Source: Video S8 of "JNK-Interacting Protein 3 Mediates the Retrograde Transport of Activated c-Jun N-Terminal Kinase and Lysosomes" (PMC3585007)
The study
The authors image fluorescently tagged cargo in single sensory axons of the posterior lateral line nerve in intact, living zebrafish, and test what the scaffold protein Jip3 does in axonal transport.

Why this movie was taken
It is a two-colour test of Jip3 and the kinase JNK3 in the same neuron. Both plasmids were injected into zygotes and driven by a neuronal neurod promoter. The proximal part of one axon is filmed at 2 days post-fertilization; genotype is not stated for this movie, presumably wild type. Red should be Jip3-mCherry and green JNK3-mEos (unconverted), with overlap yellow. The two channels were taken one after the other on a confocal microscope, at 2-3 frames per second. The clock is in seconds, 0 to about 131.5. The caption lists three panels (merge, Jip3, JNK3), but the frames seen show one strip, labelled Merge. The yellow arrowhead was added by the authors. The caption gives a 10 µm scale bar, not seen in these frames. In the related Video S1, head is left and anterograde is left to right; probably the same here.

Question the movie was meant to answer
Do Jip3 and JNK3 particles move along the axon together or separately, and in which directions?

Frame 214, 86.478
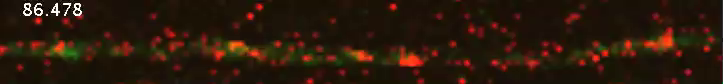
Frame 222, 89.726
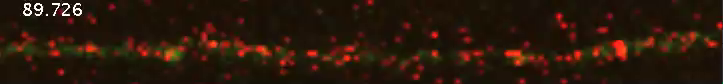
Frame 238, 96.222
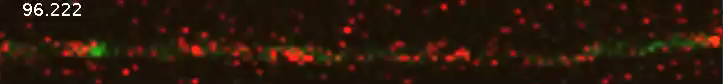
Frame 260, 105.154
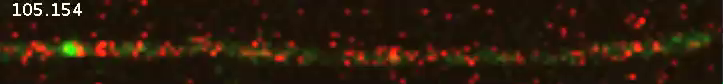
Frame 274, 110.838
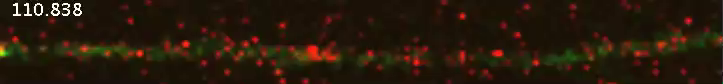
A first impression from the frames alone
Jip3 on the JNK3 carrier looks high while it moves and low while it stalls. Seen: this carrier shows clear Jip3 overlap while moving inward at about 90 s, is mostly JNK3 with little Jip3 in sampled frames of its creep and stall (about 94-105 s), and shows strong overlap again once running at about 109 s. Known: JIP3 can activate dynein-dynactin. Inference: the amount of Jip3 on the carrier might set dynein engagement, with Jip3 loss permitting a stall and its return preceding the run. Against it: the notes record Jip3 overlap at 99.1 and 103.5 s during the slow phase, another carrier moves with little visible Jip3 at 56 s, the second carrier has Jip3 while stalled at 45 s, and Jip3 noise is high.

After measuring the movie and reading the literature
Jip3 does not measurably drop during the stall
On one nerve-fibre cargo the adaptor protein Jip3 seemed to fade during a pause and return before the restart, but measuring every frame found no significant Jip3 drop in any of five slow phases on three cargoes, and on this cargo the impression came from a few noisy frames and a green partner signal that grew brighter.

A JNK3-positive carrier moving toward the cell body slows, stops for about five seconds and runs again. The first reader saw Jip3 on it while moving, little in the slow phase and strong overlap after restart, and proposed that the amount of adaptor sets dynein engagement.

What could not be tested comes first: there is one axon, no simultaneous capture, no raw intensities and no manipulation of Jip3 on a moving cargo. Cause is therefore untested whatever the correlation.

The movement is real, and the sampled merge frames look as described. The Jip3 change is not significant when every frame is measured. Red averages 41±8 in the first run, 34±7 across creep and stall (41±8 in frames 243-258) and 47±12 in the second run (circular-shift p 0.55). JNK3 rises from 60 to 103 to 123, so the blend turns greener without a measured loss of Jip3. The red/green ratio is 0.69, 0.37 and 0.39: it does not recover when the cargo runs again. Successive frames can read -41 and 87; four sampled slow frames averaged -7 where the phase averaged 34. Red is lowest after the restart, 16±9.

Across this movie, a significant dip appears in 0 of 5 slow phases on three carriers, and a significant red-speed correlation in 0 of 5 tracks. Some measurements lean the other way. Red in slow phases is lower than or equal to red in runs in all five, by 0-25%, and it rises late in the slow phase in 3 of 4 restarts, none beyond 2 SE. A scanned lag gives a correlation of 0.62 on this carrier, but is flat or reversed on two others. The test detects complete loss 94% of the time but a halving only 29%, so a modest change remains open.

In Video S10, one of two Jip3-positive lysosomes carries more Jip3 when slow (26.0±1.7 against 16.2±1.3), though its Lamp1 rises too; the other leans the opposite way without significance.

The nearest paper opened is the source, which scores co-transport per track (87% of retrograde vesicles); the passages and figures opened hold no within-track Jip3-speed analysis. Related papers show JIP3 dose effects between neurons, dynein activation in vitro and Jip3-Ret51 co-transport.

One leftover: a stationary Jip3 spot at this stall site afterwards, 1 of 3 sites, post hoc and untested.

Verdict: noise, sparse sampling and a brightening green channel; the dose-sets-dynein reading is not supported.

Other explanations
1. Jip3 loss permits the stall and its return causes the restart: about 3%. Against: stall red equals run red; R/G does not recover; red is lowest just after restart; 0 of 5 slow phases significant; one S10 lysosome goes the other way. For: red higher in the last 6 stall frames (27 to 55, SE 19); lagged R-v correlation up to 0.62 at 9 frames, but lags were scanned on one smoothed series, it is flat on C2 and -0.45 on C1.
2. Modest Jip3 change (under about 50%) hidden in noise: about 13%. For: slow red 0-25% lower or equal in 5 of 5 phases. Against: each within error; a speed-dependent sequential-capture or blur effect was not modelled.
3. Stationary Jip3 at the stall site inflating stall red and masking a real loss: about 3%. For: a spot is there after departure. Against: none there at 220-234.
4. Focus or display change alone: about 1% as sole cause. It fits green near 257-271 but not the earlier rise at 237-245.

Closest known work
PMC3585007 (opened), nearest: the same Jip3-JNK3 retrograde co-transport, scored per track; no within-track dose-speed measure.
PMC6718271 (passages opened): Jip3-mCherry/Ret51 retrograde co-transport in the same nerve, counted per particle.
PMC9799976 (passages opened): JIP3 overexpression raises and knockdown lowers TrkB retrograde transport; a dose effect between neurons, not along one track.
PMC7615804 (passages opened): truncated JIP3 activates dynein-dynactin in vitro; full length is autoinhibited.
PMC12937800 (abstract only): pauses as active motor-driven states.
Left as new: only a null measurement on one axon.

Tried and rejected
Windows of 11, 17 and 25 px agree. R~v, G~v and R/G~v on five tracks, lagged correlations and circular shifts on C1, C2 and C4, five slow phases, and red before each of four restarts were tested. Normalising red to the axon background does not restore the pattern: C4 1.08, 0.97, 0.83 for run, stall, run. Repeated frames: none in the main movie; frozen title segments in S10 excluded. Pre-existing Jip3 spots as a cause of stalling: no consistent spot before arrival. Frames 167-195, where two tracks merge, left out. S10 p-values ignore autocorrelation, and its red and Lamp1 both change with time, so S10 is weak counter-evidence.

